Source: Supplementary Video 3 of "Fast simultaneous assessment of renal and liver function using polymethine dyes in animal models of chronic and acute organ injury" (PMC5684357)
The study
The authors inject near-infrared polymethine dyes into the blood of anaesthetised rats and mice and follow them in plasma, bile, urine and living tissue, to test them as indicators of liver and kidney function. DY-654 is the dye used for the kidney.

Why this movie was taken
It belongs to experiments on how DY-654 is handled by the kidney. The small dye was bound covalently to a large comb-shaped polymer, estimated as a cylinder about 15 nm long and 4 nm wide, with at most one dye per chain. This conjugate (P1-DY-654, red) was injected into the tail vein during imaging. Blue is NAD(P)H autofluorescence, which shows the tissue, including the kidney tubules. Confocal intravital microscopy of the exposed mouse kidney; no injury model is mentioned for this movie. Single panel, 1 frame per minute, printed clock 0 to 2280 s (38 min). Scale bar 100 µm. The exact moment of injection is not stated.

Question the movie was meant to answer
Where in the kidney tissue does the polymer-bound dye signal appear after injection, when, and how does it change over time?

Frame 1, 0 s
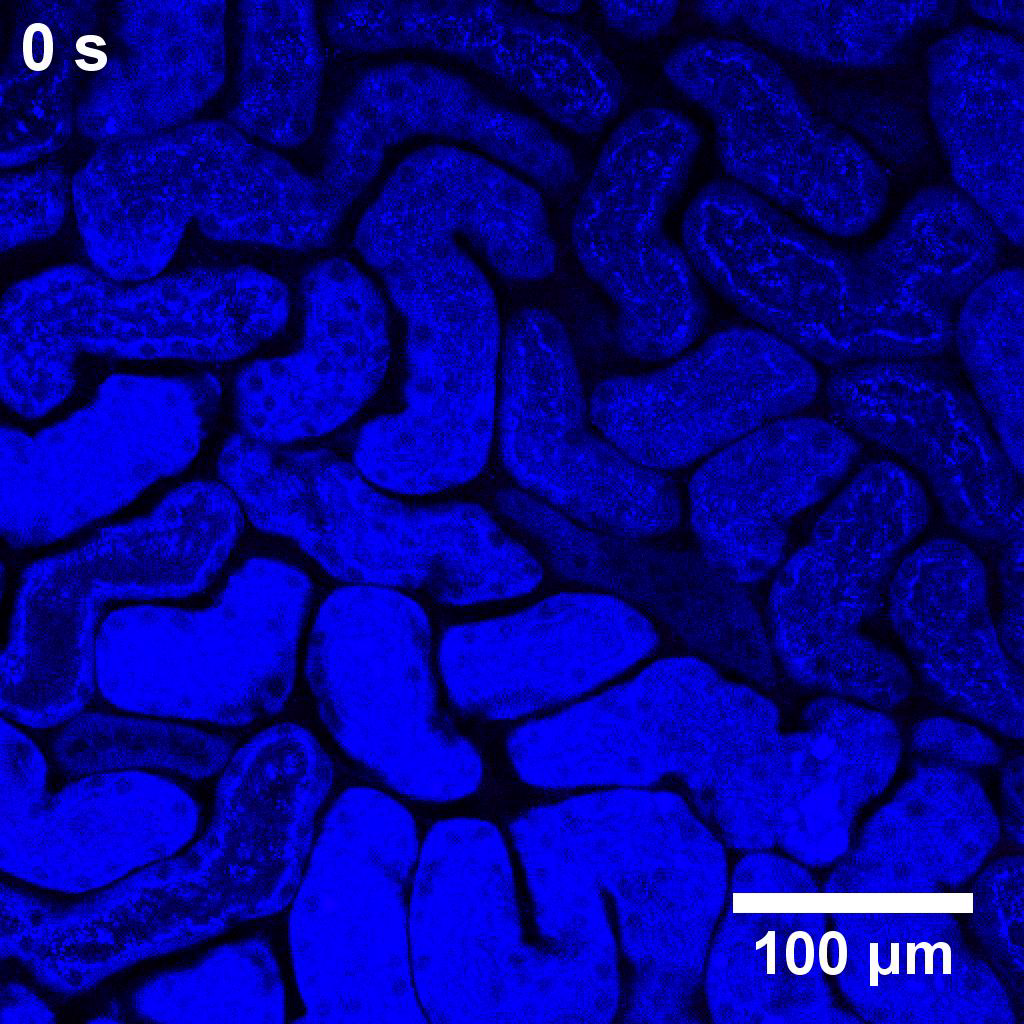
The outer cortex of a living mouse kidney is in view, packed with folded tubules whose epithelial cells glow with NAD(P)H, largely from mitochondria that power reabsorption. Most are probably proximal convoluted tubules, judging by their width and strong autofluorescence; round dark spots within the walls are nuclei, which hold little of this signal. Some tubules are cut through their core, where a bright, granular line probably marks the apical border around the lumen, while others are grazed through the wall. A few dim profiles may be distal segments or tubules slightly out of focus, and the uneven brightness across the field could reflect depth as much as metabolism.

The dark gaps between tubules hold interstitium and peritubular capillaries. Blood reaches these capillaries after passing the glomeruli, none of which is evident here. Small solutes are filtered there into the tubule lumen, and tubule cells can also take up some organic anions from the capillary side. Binding DY-654 to a long polymer tests which routes remain open: retention in capillaries, filtration into lumens, or uptake into cells.

No P1-DY-654 signal is shown in any compartment, and the tubules are plump and intact. The dye channel is blank almost everywhere, however, so this frame shows the anatomy but is only weak evidence for the signal level before injection.

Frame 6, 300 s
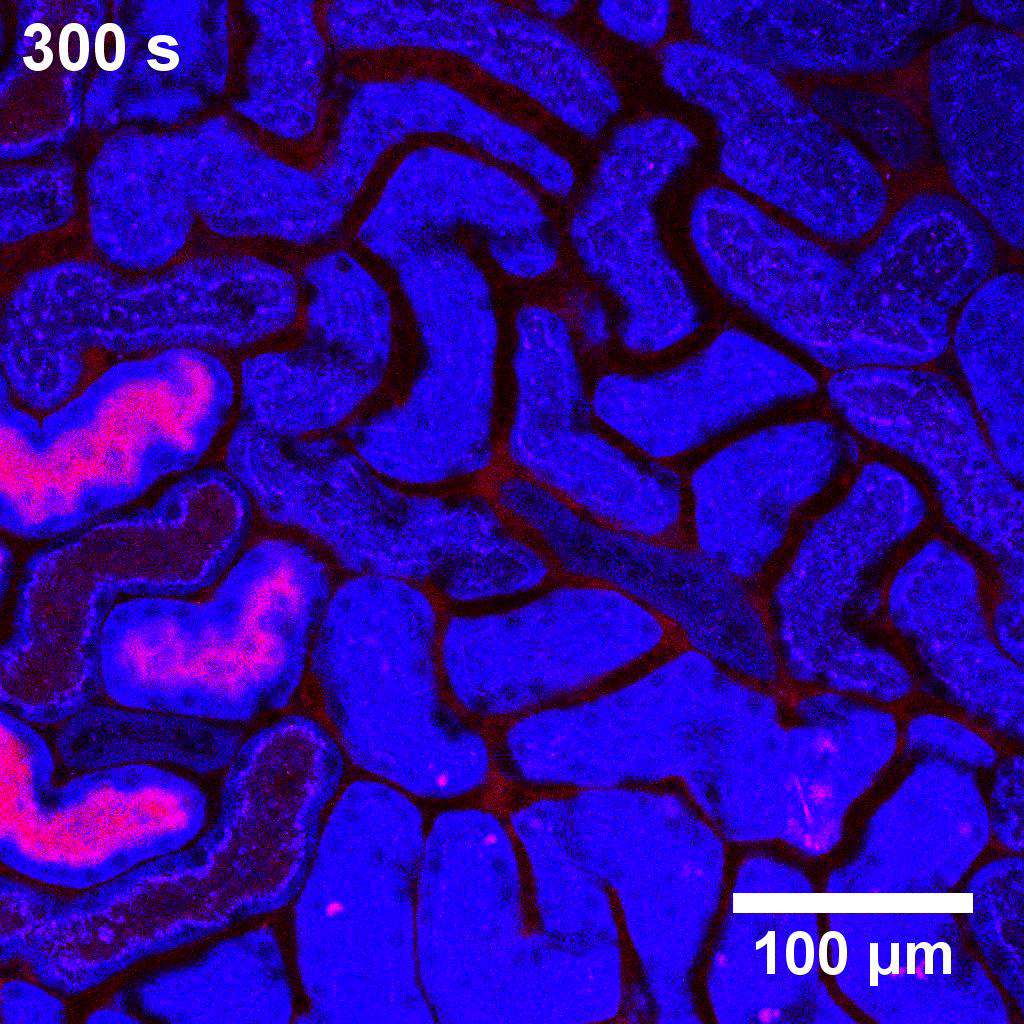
P1-DY-654 reaches the cortex with the blood and probably passes the glomerular filter despite its polymer. By 60 s it fills the spaces between tubules, mostly peritubular capillaries, though leakage into interstitium cannot be excluded. It is also faintly present in two open tubule lumens, inside the bright apical border, which supports the earlier reading of that line. One of these lumens loses most of its label by 120 s, as a first filtered pulse would if it were flushed on; the other holds its faint label until about 240 s. The vessels lose only about a third of their signal by 300 s, so much conjugate stays in the blood or around it. The 60 s NAD(P)H image repeats the 0 s one down to its noise, so the arrival time is not resolved.

Meanwhile other tubules load strongly from the centre: one, already labelled at 60 s, brightens to 240 s, and two more fill abruptly between 240 and 300 s. The basal walls stay largely unlabelled, and neighbours sharing the same blood supply do not load, so delivery through the lumen fits better than uptake from capillaries. These are probably downstream segments, where water reabsorption concentrates the filtered conjugate. Overlap with NAD(P)H leaves apical binding or uptake possible. Scattered puncta may be autofluorescent lysosomes, as the largest group also glows in the NAD(P)H channel. The gaps between tubules widen, but a focus shift could explain this.

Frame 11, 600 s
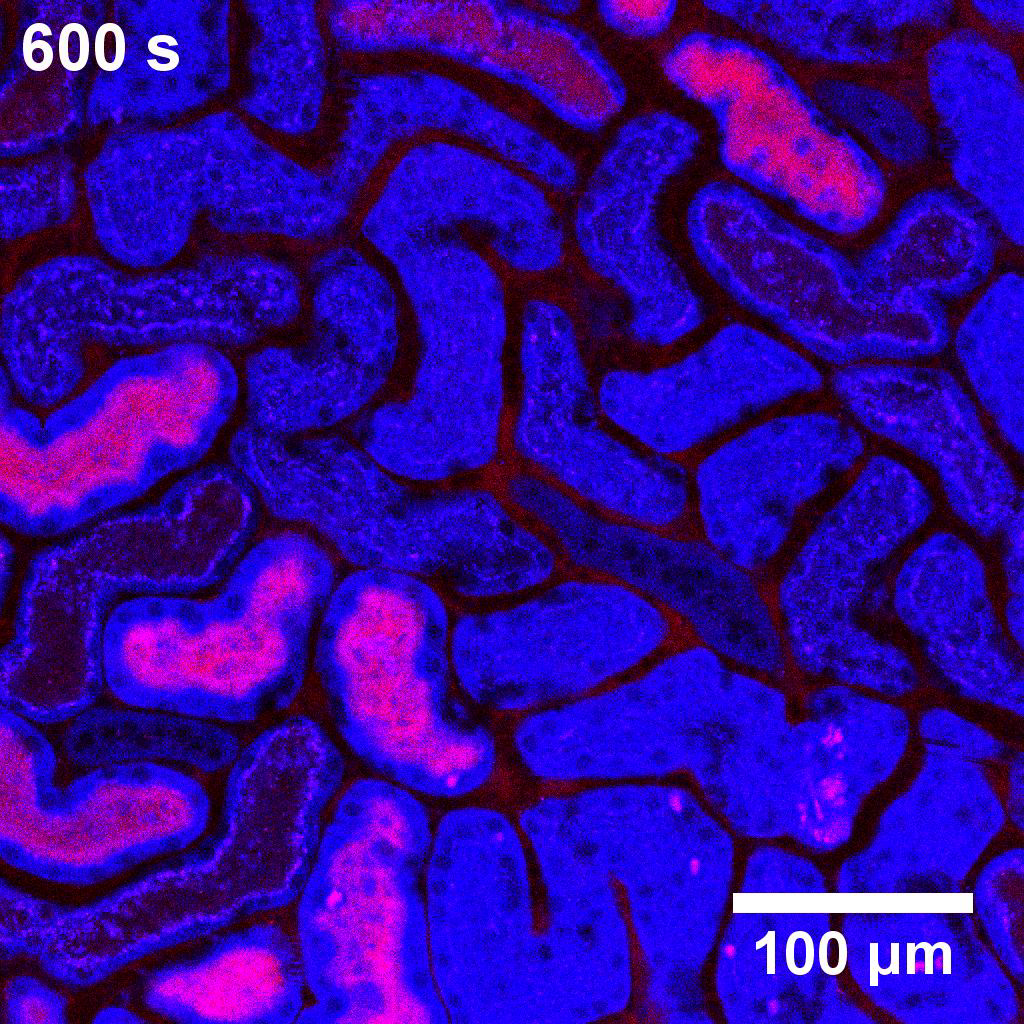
More nephrons now carry P1-DY-654, and they join one by one. One tubule fills between 300 and 360 s, another starts from a central patch at 480 s, and several more are loaded by 540 s. Beside the 480 s tubule, a neighbour that had only a narrow, granular core now shows an open, faintly labelled lumen, and one lumen in the granular group nearby carries a similar trace. Dilute lumen and concentrated segment thus appear together again, as they did earlier, which supports filtration followed by concentration downstream. Filtrate flow may have begun late in these nephrons, although a focus shift could help reveal the lumen.

The signal also passes on: one tubule loaded by 300 s fades gradually, and another dims clearly from 540 to 600 s. That favours moving luminal fluid over lasting cell uptake. Rounded unlabelled spots within the signal could be nuclei, however, so some dye may lie in cells or be seen through overlapping epithelium.

The conjugate stays in the vessels between tubules: their signal hardly falls from 300 to 600 s. In the authors' control movie, free DY-654 left the intertubular spaces within about five minutes, so the polymer clearly prolongs circulation, and these late-loading nephrons may still be receiving fresh filtrate.

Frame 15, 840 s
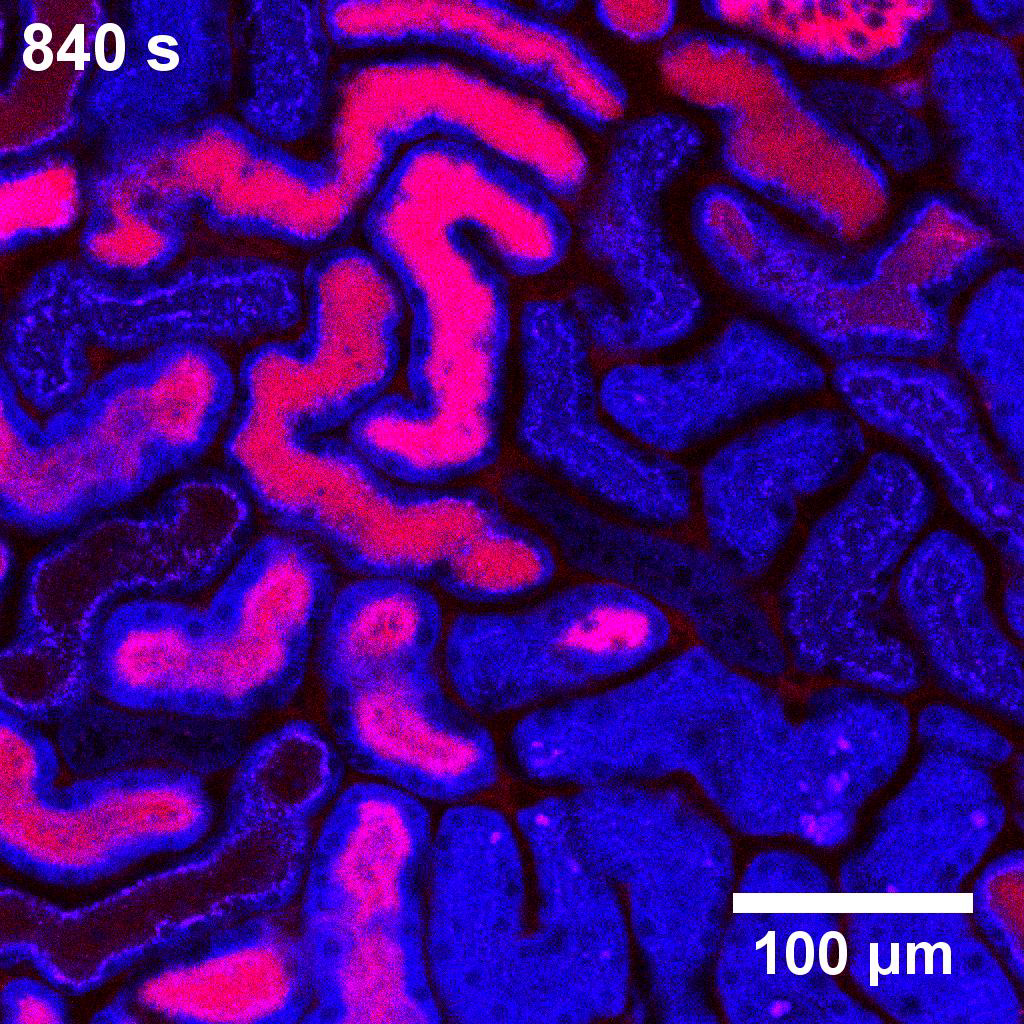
P1-DY-654 now travels along the nephron as a moving bolus, the clearest sign so far of delivery through the lumen. At 660 s one long convoluted tubule carries strong signal in its lower part, tapering to a front at the bend; by 720 s the conjugate has advanced through the bend while the part behind dims. The winding tubule above it also fills by 720 s, and its S-shaped neighbour fills along its whole visible length, about 200 µm, by 780 s. These three load in order and may be successive lengths of one nephron, though their connections are out of view. An open lumen at the right edge also brightens at 840 s.

The vessels between tubules keep most of their signal to 720 s and weaken by 840 s, when NAD(P)H also dims across the field, so part of that loss may be a focus shift. Conjugate is therefore still in the blood, and these late arrivals could reflect continued filtration as well as transit time and water removal.

In the S-shaped tubule, NAD(P)H once spanned the whole profile but now forms a rim around the labelled core, suggesting that a narrow lumen has opened, though focus may contribute. One newly labelled tubule still shows nucleus-like dark spots, so cytoplasmic dye or overlapping epithelium remains possible there. A previously dilute lumen also strengthens by 840 s, so weak and strong signal need not mark fixed upstream and downstream segments.

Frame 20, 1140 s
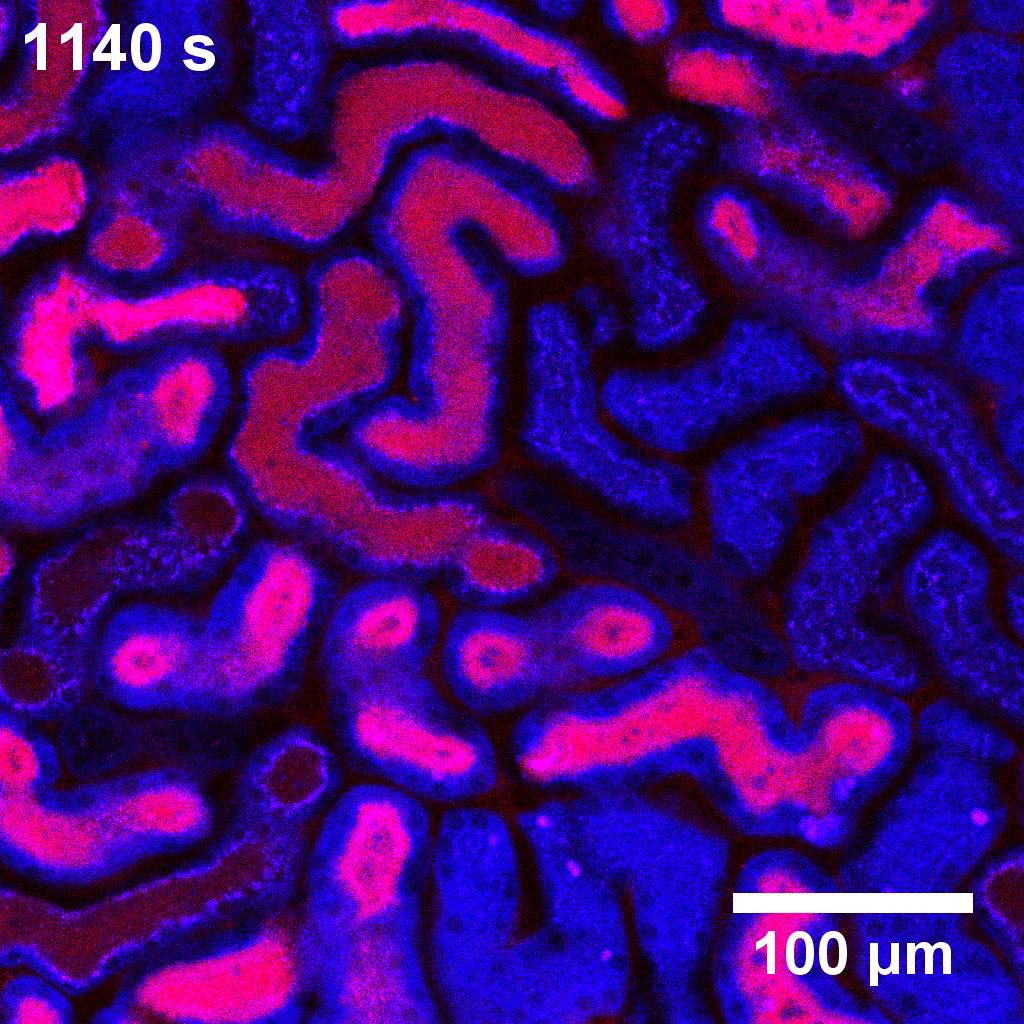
Some nephrons are only now receiving P1-DY-654, while earlier ones clear, so cortical transit stays staggered. The clearest case is a tubule with a granular apical border: labelled fluid enters one end at 1020 s, rounds the bend by 1080 s and runs between the two apical lines by 1140 s, with an abrupt front and unlabelled lumen beyond. This is direct evidence for luminal delivery. The front covers roughly 40-55 µm per minute. Intravital measurements in mice give single-nephron filtration of about 2-7 nl per minute [PMC8210690, PMC9192459], which in a lumen 20 µm wide means several millimetres per minute, so filtrate here is probably nearly stagnant, through low filtration or heavy water reabsorption. Flow is not equally slow everywhere: a large tubule fills along its visible length, over 150 µm, between 900 and 960 s, and the right-edge lumen that brightened at 840 s is pale again by 900 s.

Meanwhile the long convoluted tubules and the S-shaped one dim in step, by almost 40% from 900 to 1080 s, and most brighten slightly by 1140 s. The shared course fits successive lengths of one nephron being flushed together; simple bleaching would not spare the neighbours that stay bright. In several of those, the label contracts to narrower cores, suggesting lumen narrowing or a focus shift. Small dark spots there keep epithelial uptake possible.

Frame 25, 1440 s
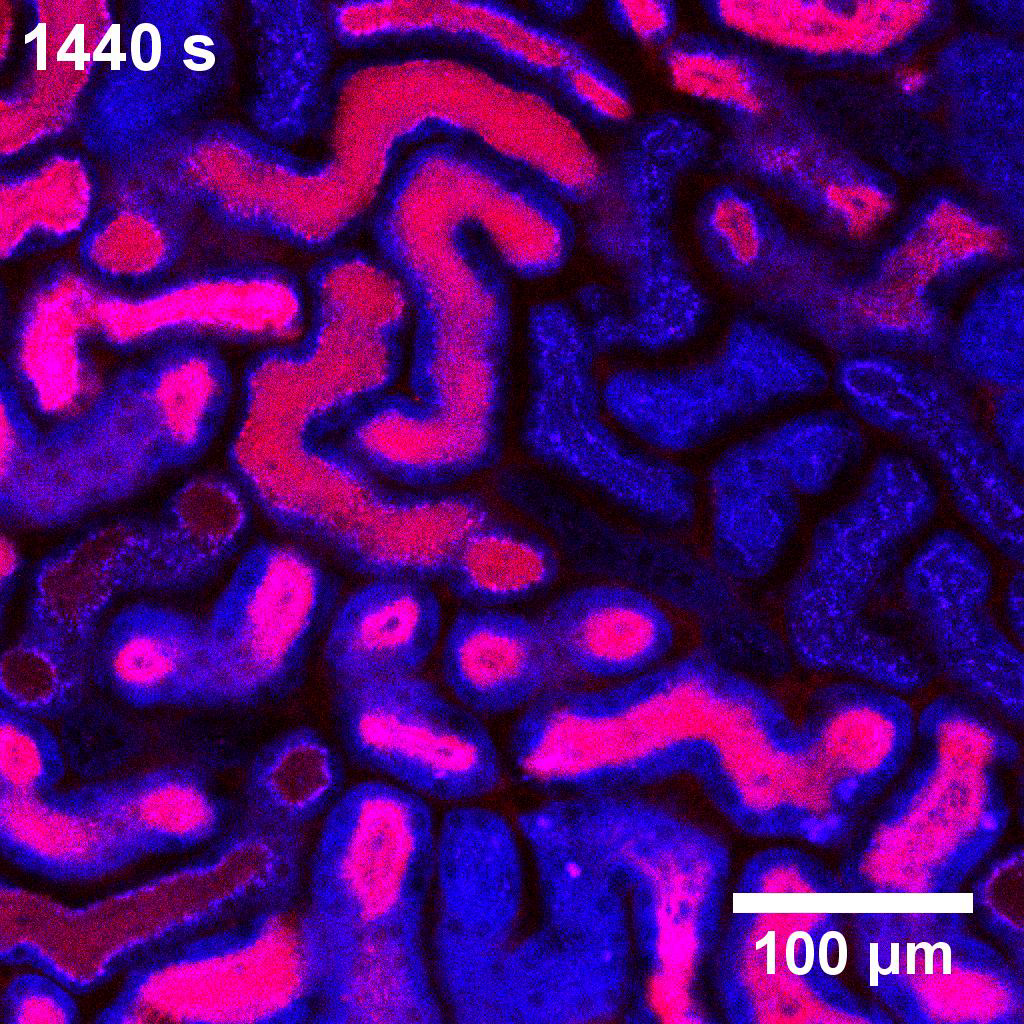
Late nephrons are still receiving P1-DY-654 in turn. The tubule with the travelling front is loaded to its visible end by 1200 s and stays bright. Near the lower right, one tubule shows patchy label at 1200 s that merges into a strong, continuous core by 1320-1440 s; fluid may be percolating through a nearly closed lumen or between microvilli. Nucleus-like dark spots there still allow some epithelial uptake. A third tubule loads from one end at 1320 s and advances only a few tens of µm by 1380 s, again consistent with sluggish luminal flow.

The long convoluted tubules now brighten modestly again, so the earlier dimming was not simple one-way washout. Continued filtration of residual plasma conjugate, with water removal, could raise luminal concentration, though focus may contribute. A cluster of granular tubules remains essentially unlabelled despite neighbouring vessels that carried conjugate, which still argues against general uptake from blood and suggests little filtrate is reaching them.

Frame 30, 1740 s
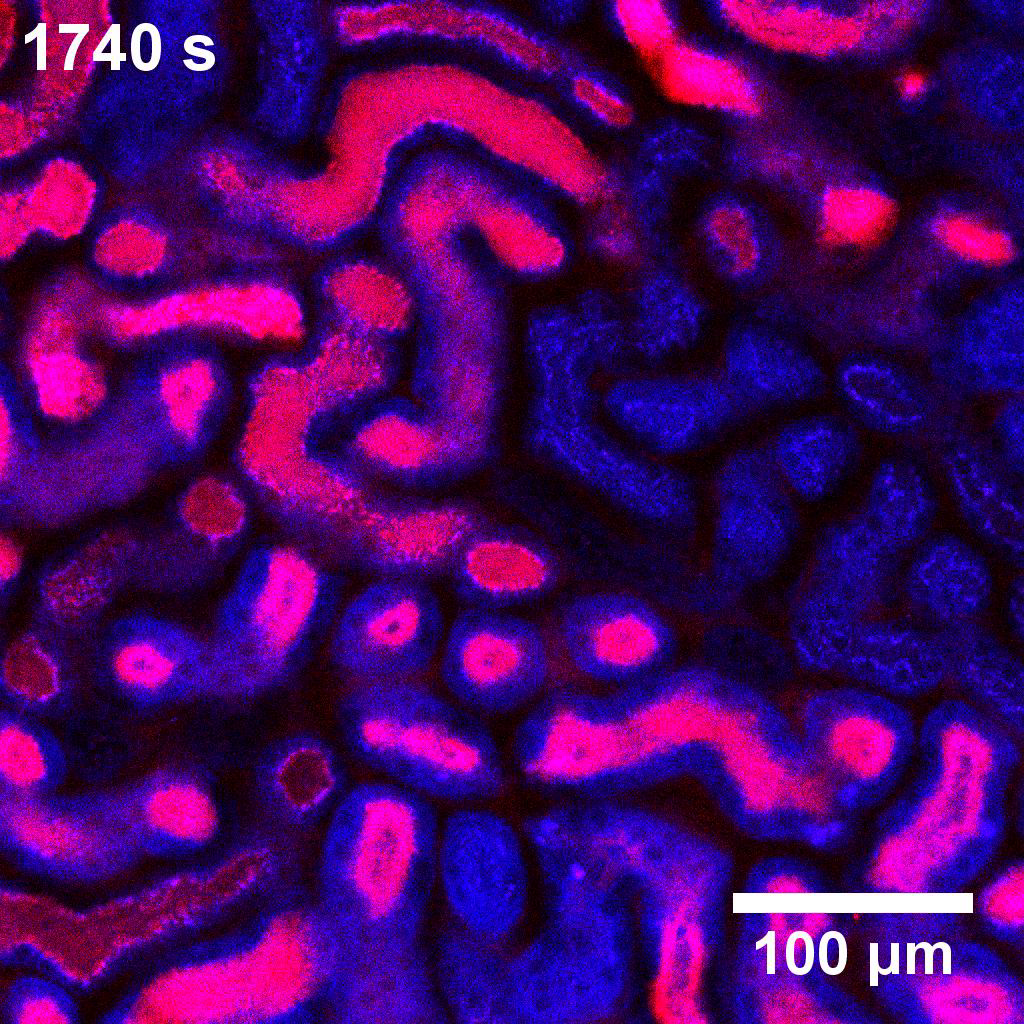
Late boluses of P1-DY-654 are still arriving about half an hour into the recording, so filtered fluid keeps moving through a few nephrons. In the upper right, two profiles brighten abruptly between 1620 and 1680 s; they were two ends of one continuous tubule when it first loaded at 480-540 s, so a second bolus is entering a nephron that had largely faded. A segment just above and a neighbouring profile fill by 1740 s, perhaps further cuts through the same convoluted tubule. At the right edge, a lumen that carried only dilute conjugate gains label from about 1500 s and is strongly loaded by 1740 s. This again shows concentration changing within one lumen, through a passing bolus or water removal.

The long tubule along the upper edge does the opposite: its core dims modestly, while its granular apical border stands out and stays labelled. That fits luminal washout, with some conjugate left at the brush border or just beneath it. Two lower-right tubules likewise show label along both sides of a dimmer centre from about 1560 s.

The S-shaped tubule's middle limb also fades, but many unlabelled profiles change outline by 1740 s, so part of that loss is probably a focus shift. The granular cluster remains unlabelled.

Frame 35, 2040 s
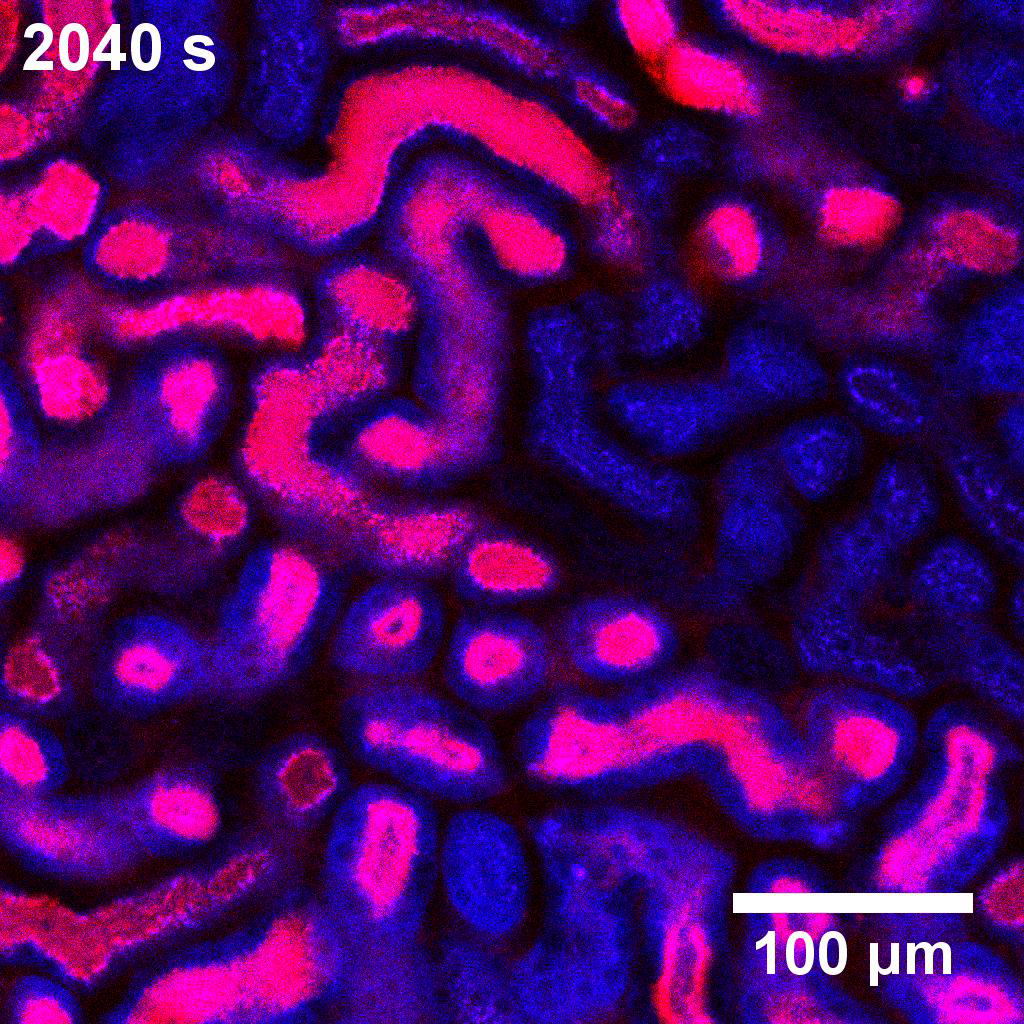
Filtered P1-DY-654 travels through a convoluted tubule in the upper right as a short bolus. The profile that had loaded by 1740 s passes label into an adjoining limb by 1800 s and around its bend by 1860 s, advancing roughly 40 µm per minute, as slowly as the earlier front. The bend then dims, and by 2040 s the starting profile has faded too. Between 1860 and 1920 s a previously dilute lumen beyond the bend fills strongly. Before the focus shifted, at about 480-780 s, both ends and the bend formed one continuous V-shaped lumen, so this is very probably the same bolus reaching the far limb. It is one of the best examples of luminal transit in the recording.

The right-edge lumen loaded at 1740 s falls back by about a third to 1920 s but stays more labelled than before its rise, so a peak passed without full clearance.

Elsewhere, the long convoluted tubules and several dilute lumens brighten modestly, perhaps through continued filtration or water removal. Signal between tubules is now close to tissue background, so little conjugate seems to be left in the blood near this plane. The granular cluster stays unlabelled even where one lumen appears open, so a closed lumen alone cannot explain the missing dye.

